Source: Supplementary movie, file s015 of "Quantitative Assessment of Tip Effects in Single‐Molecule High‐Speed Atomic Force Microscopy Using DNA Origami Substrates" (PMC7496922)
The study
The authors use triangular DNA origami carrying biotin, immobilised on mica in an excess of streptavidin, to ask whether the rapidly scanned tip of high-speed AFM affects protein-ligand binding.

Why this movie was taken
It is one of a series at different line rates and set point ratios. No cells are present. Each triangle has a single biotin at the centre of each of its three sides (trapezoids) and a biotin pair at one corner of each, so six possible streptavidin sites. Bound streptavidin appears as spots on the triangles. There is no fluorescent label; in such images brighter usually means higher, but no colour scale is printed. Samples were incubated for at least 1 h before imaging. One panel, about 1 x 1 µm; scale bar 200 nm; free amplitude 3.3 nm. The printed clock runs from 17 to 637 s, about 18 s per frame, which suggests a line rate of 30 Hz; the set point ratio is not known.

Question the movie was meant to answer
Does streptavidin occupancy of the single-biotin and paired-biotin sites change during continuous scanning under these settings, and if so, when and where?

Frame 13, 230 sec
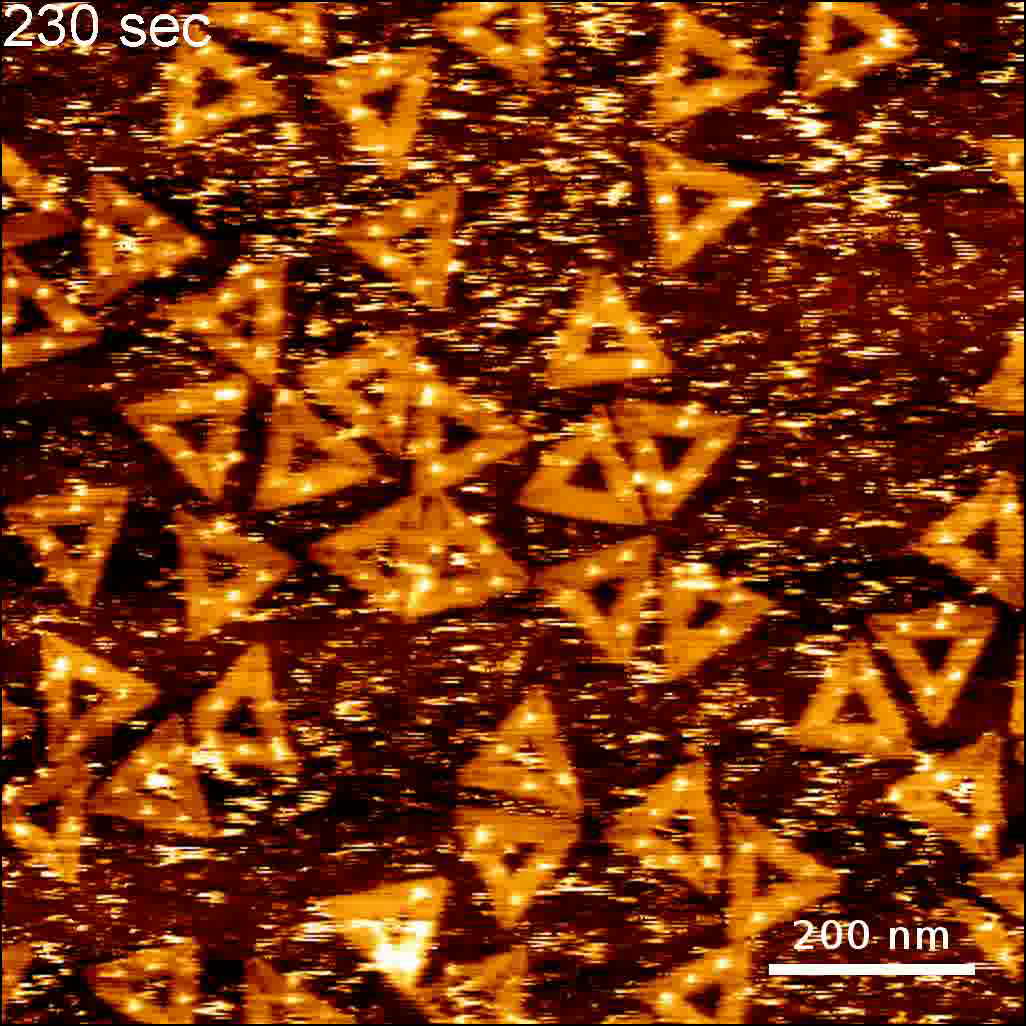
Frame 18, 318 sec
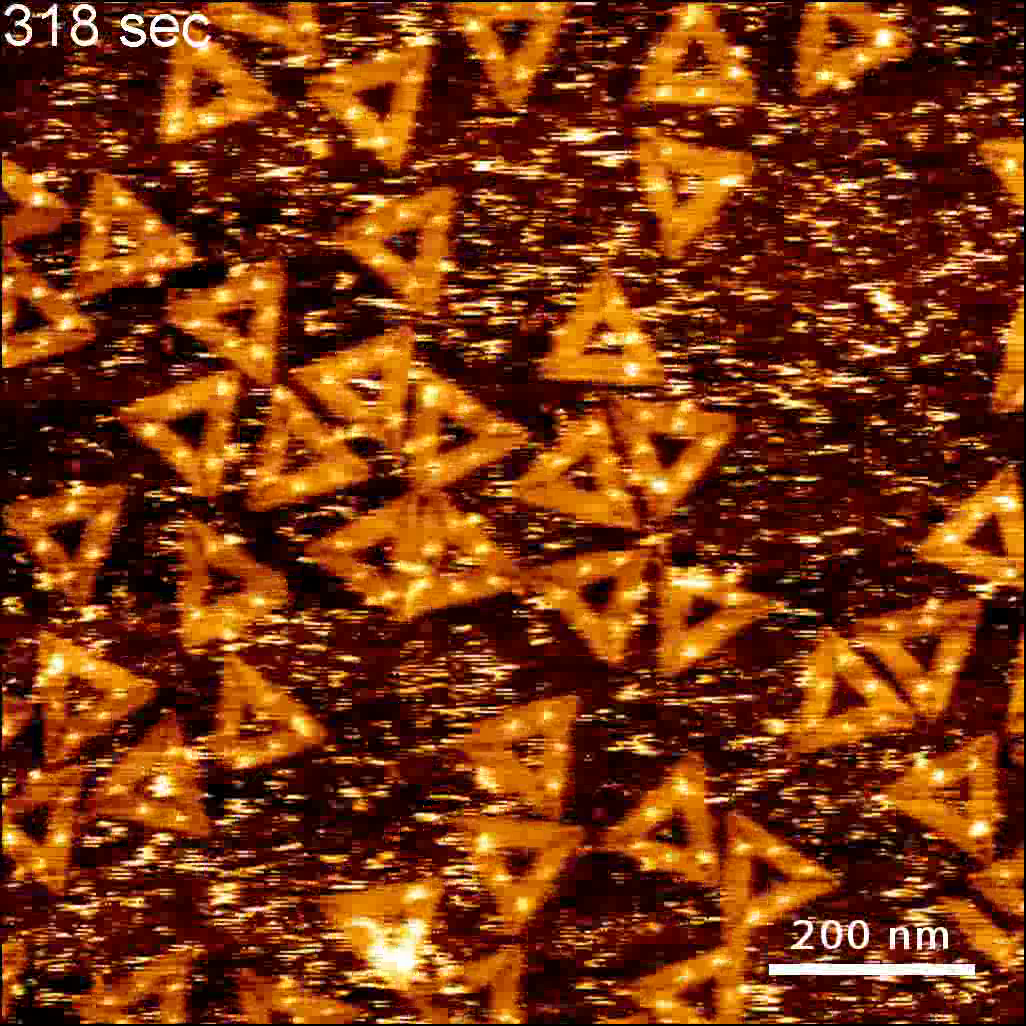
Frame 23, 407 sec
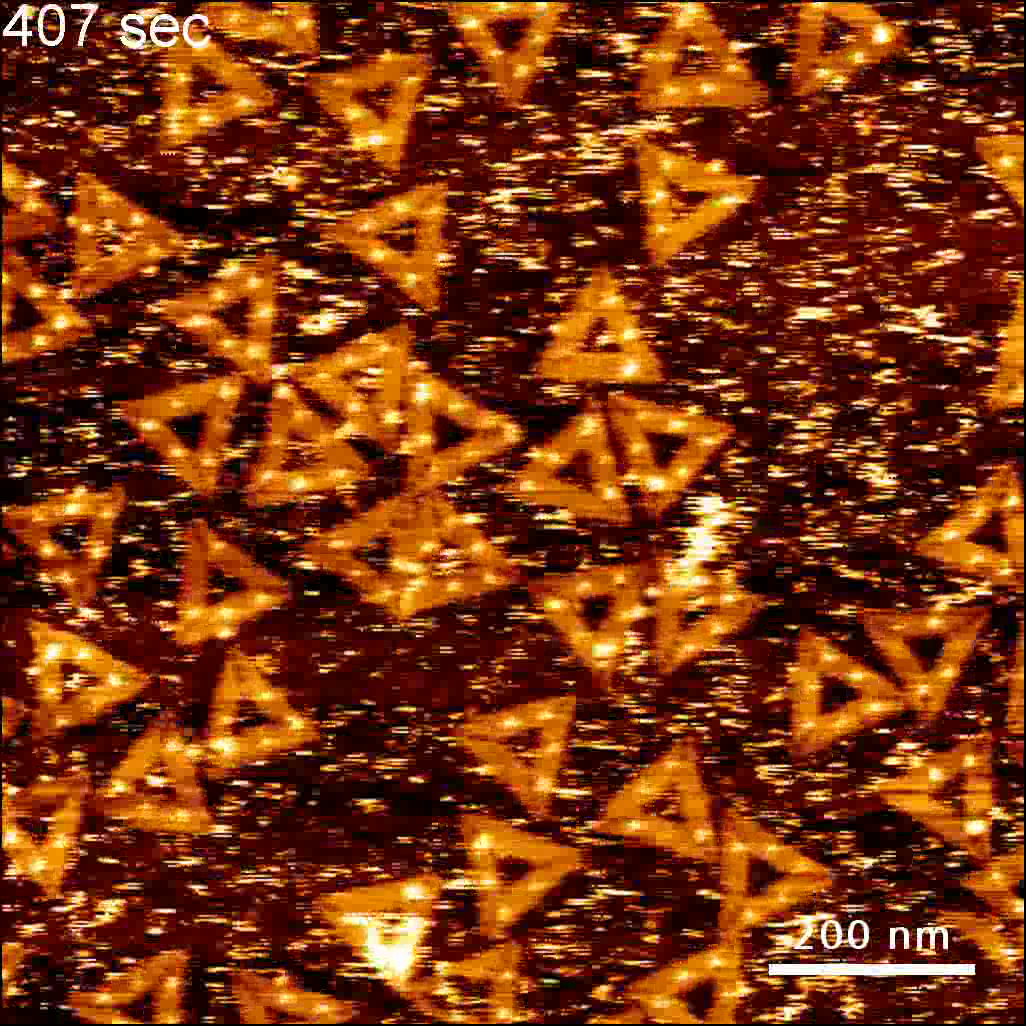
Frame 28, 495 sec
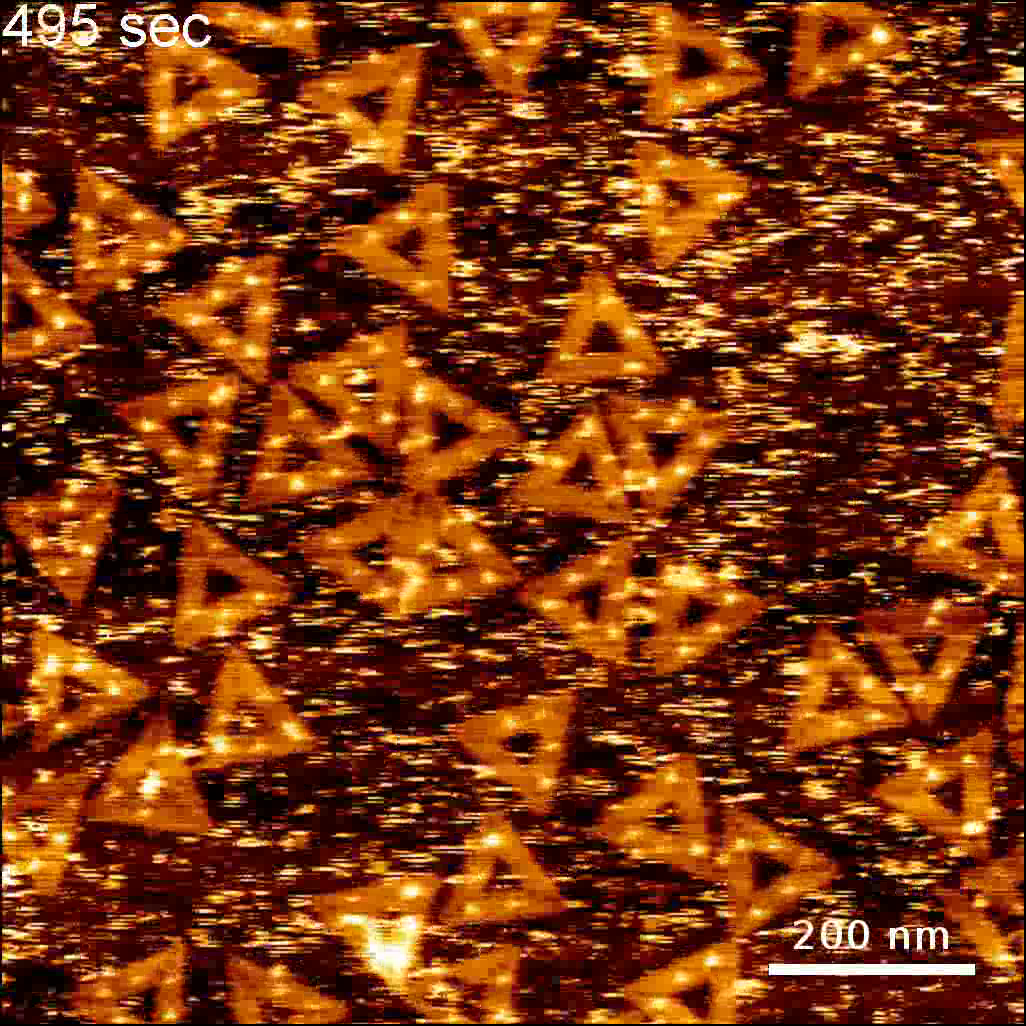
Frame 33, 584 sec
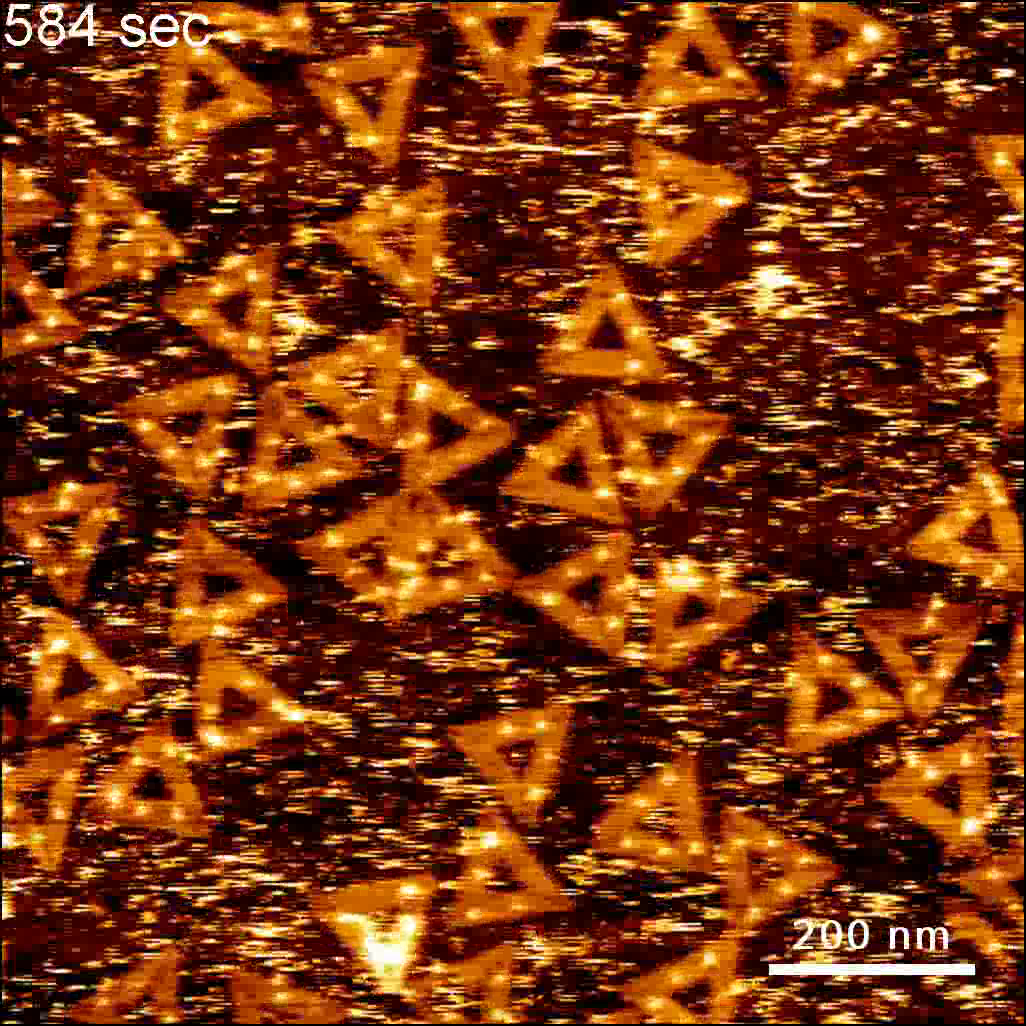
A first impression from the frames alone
Empty single-biotin sites do not refill in an excess of streptavidin. Sites emptied between 159 and 283 s stay bare to 637 s, and none of the 15 side sites scored vacant at the start fills. Intact biotin in excess streptavidin should rebind protein, and much loose protein is seen nearby. The biotin or its strand may have left with the protein, the biotin may be buried, or the free material may be inactive or already saturated. There is a selection effect: a site that refills within one 18 s scan is never scored as lost, so long-lived vacancies are what this frame rate can detect.

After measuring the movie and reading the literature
Some emptied streptavidin sites refill, others stay bare
Of the single-biotin sites that lost their protein during scanning, 4 clearly picked up a new one (5 events) and 6 stayed bare for the remaining 6-8 minutes, so the claim that emptied sites do not refill holds only for part of them.

Each DNA triangle offers streptavidin three single biotins and three biotin pairs. The first reader saw single sites lose protein and never regain it despite excess streptavidin. What would explain a bare site (a strand probe, fresh protein, faster frames) was not tested here; only the fates are seen.

I aligned the triangles frame by frame, fitted the six sites and followed 63 single sites on 21 triangles over 36 scans. Six empty at frames 9-16 and stay bare for 370-500 s, whatever cut is used. Seven are never filled (six at the lowest cuts). That part of the observation stands.

The general statement does not. Four sites refill in five firm events. Site r1 empties at frame 6, refills at 10, empties at 16 and refills at 30, about 250 s later; i1, e1 and v1 refill after 3-6 frames. Three more sites (s1, s2, w2) lie in sheared frames and I no longer count them. Two firm events, i1 and e1, fail a stricter brightness rule. Spots do appear at off-site points, but sustained gains there are rare: 3 in 2439 bare frames, against 10 in 69 at the remaining single sites. The refills speak against inactive or exhausted protein as the general cause.

Fates differ on one triangle: e0 stays bare while e1 refills. In the 40 Hz movie s016 the pairs 3,1/3,2 and 13,1/13,0 do the same, although one of its automatic refills, 14,2, proved doubtful. Exclusion by the tip alone fits this poorly. A missing, lost or shielded biotin at the bare sites is the simplest inference, but two classes beat one slow rate only weakly (p 0.046; stronger values in a check included doubtful events).

The source paper already reports the core. Fig 1b shows a single site empty for its last 350 s, read as the tip preventing rebinding. Its panels for this movie, matched through Fig S1, dip, recover and settle at 87 % (Figs 2 and S6): refilling plus about two lasting vacancies in 15. It also proposes a shielded spacer. PMC11475364, at 50 ms per frame, classes sites as constant on, constant off or fluctuating and explains constant-off sites by missing or unlabelled staples.

Left over are a per-site count and the differing fates of neighbours. Probing the biotin staple after scanning would decide the cause.

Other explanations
A. The tip keeps free protein off (authors, Fig 1b). For: losses rise with line rate in their Figs 2 and 5. Against as sole cause: neighbours under the same tip refill. 0.25 as main cause of lasting vacancies.
B. Spacer/biotin shielded after rupture (authors). Fits r1 refilling after about 250 s. 0.35. Untested.
C. Biotin or staple removed with the protein. Fits permanence; no direct evidence. 0.25. Untested.
D. Inactive or saturated free streptavidin as a general cause: contradicted by 5 firm refill events. Under 0.05.
E. Missed spots, drift, shear. Not for the six lasting vacancies (same at every cut), 0.03; plausible for s1, s2, w2 gaps, about 0.5.
F. The returning spot is non-specific material on the site, not biotin-bound. Off-site gains are about 100 times rarer per bare frame, but height cannot identify the protein. 0.1.
G. Missing or unlabelled staple for never-filled sites: 0.7 (explanation given in PMC11475364).

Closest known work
Nearest besides the source: PMC11475364 (Small 2022; passages opened). HS-AFM at 50 ms per frame on rectangular origami; sites classed constant on, constant off and fluctuating; for the dT7 linker 88 % fluctuate and 7 % are constant off, put down to missing or unlabelled staples; rebinding put down to excess protein; mean monodentate occupancy fell about 40 % despite rebinding. Same: refilling and never-filled sites side by side, net loss under the tip. Differs: other linkers and shape, frames about 350 times faster. It covers the sub-second test that the reader proposed.
Source PMC7496922 (opened): reports lasting emptiness and recovery dips for this movie.
PMC12257290 (passages opened): array yields imaged in air, no kinetics. PMC7096159 (search listing only): rupture force depends on tether geometry.
Left as new: only the per-site count in this movie and the different fates of neighbouring sites on one triangle.

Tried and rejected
Free spot detection picked up streaks and edges; replaced by the six-site model. Triangle t rejected (misaligned), c (poor fit), y (partly off-frame); y2's clear fill at frame 14 is therefore not counted. The first off-site control was contaminated by extra objects and was repeated on interior points. Events at s1, s2, w2 demoted after strips showed shear; i2, j0, k2 demoted as cut-dependent. Earlier mixture p of 0.01 and 0.003 superseded by 0.046. Clustering of losses at frames 9-16 not pursued (window chosen afterwards). Literature searches found no closer report of staple or biotin loss. Not done: measurement of s002 and s017, per-event checks of most s016 runs.

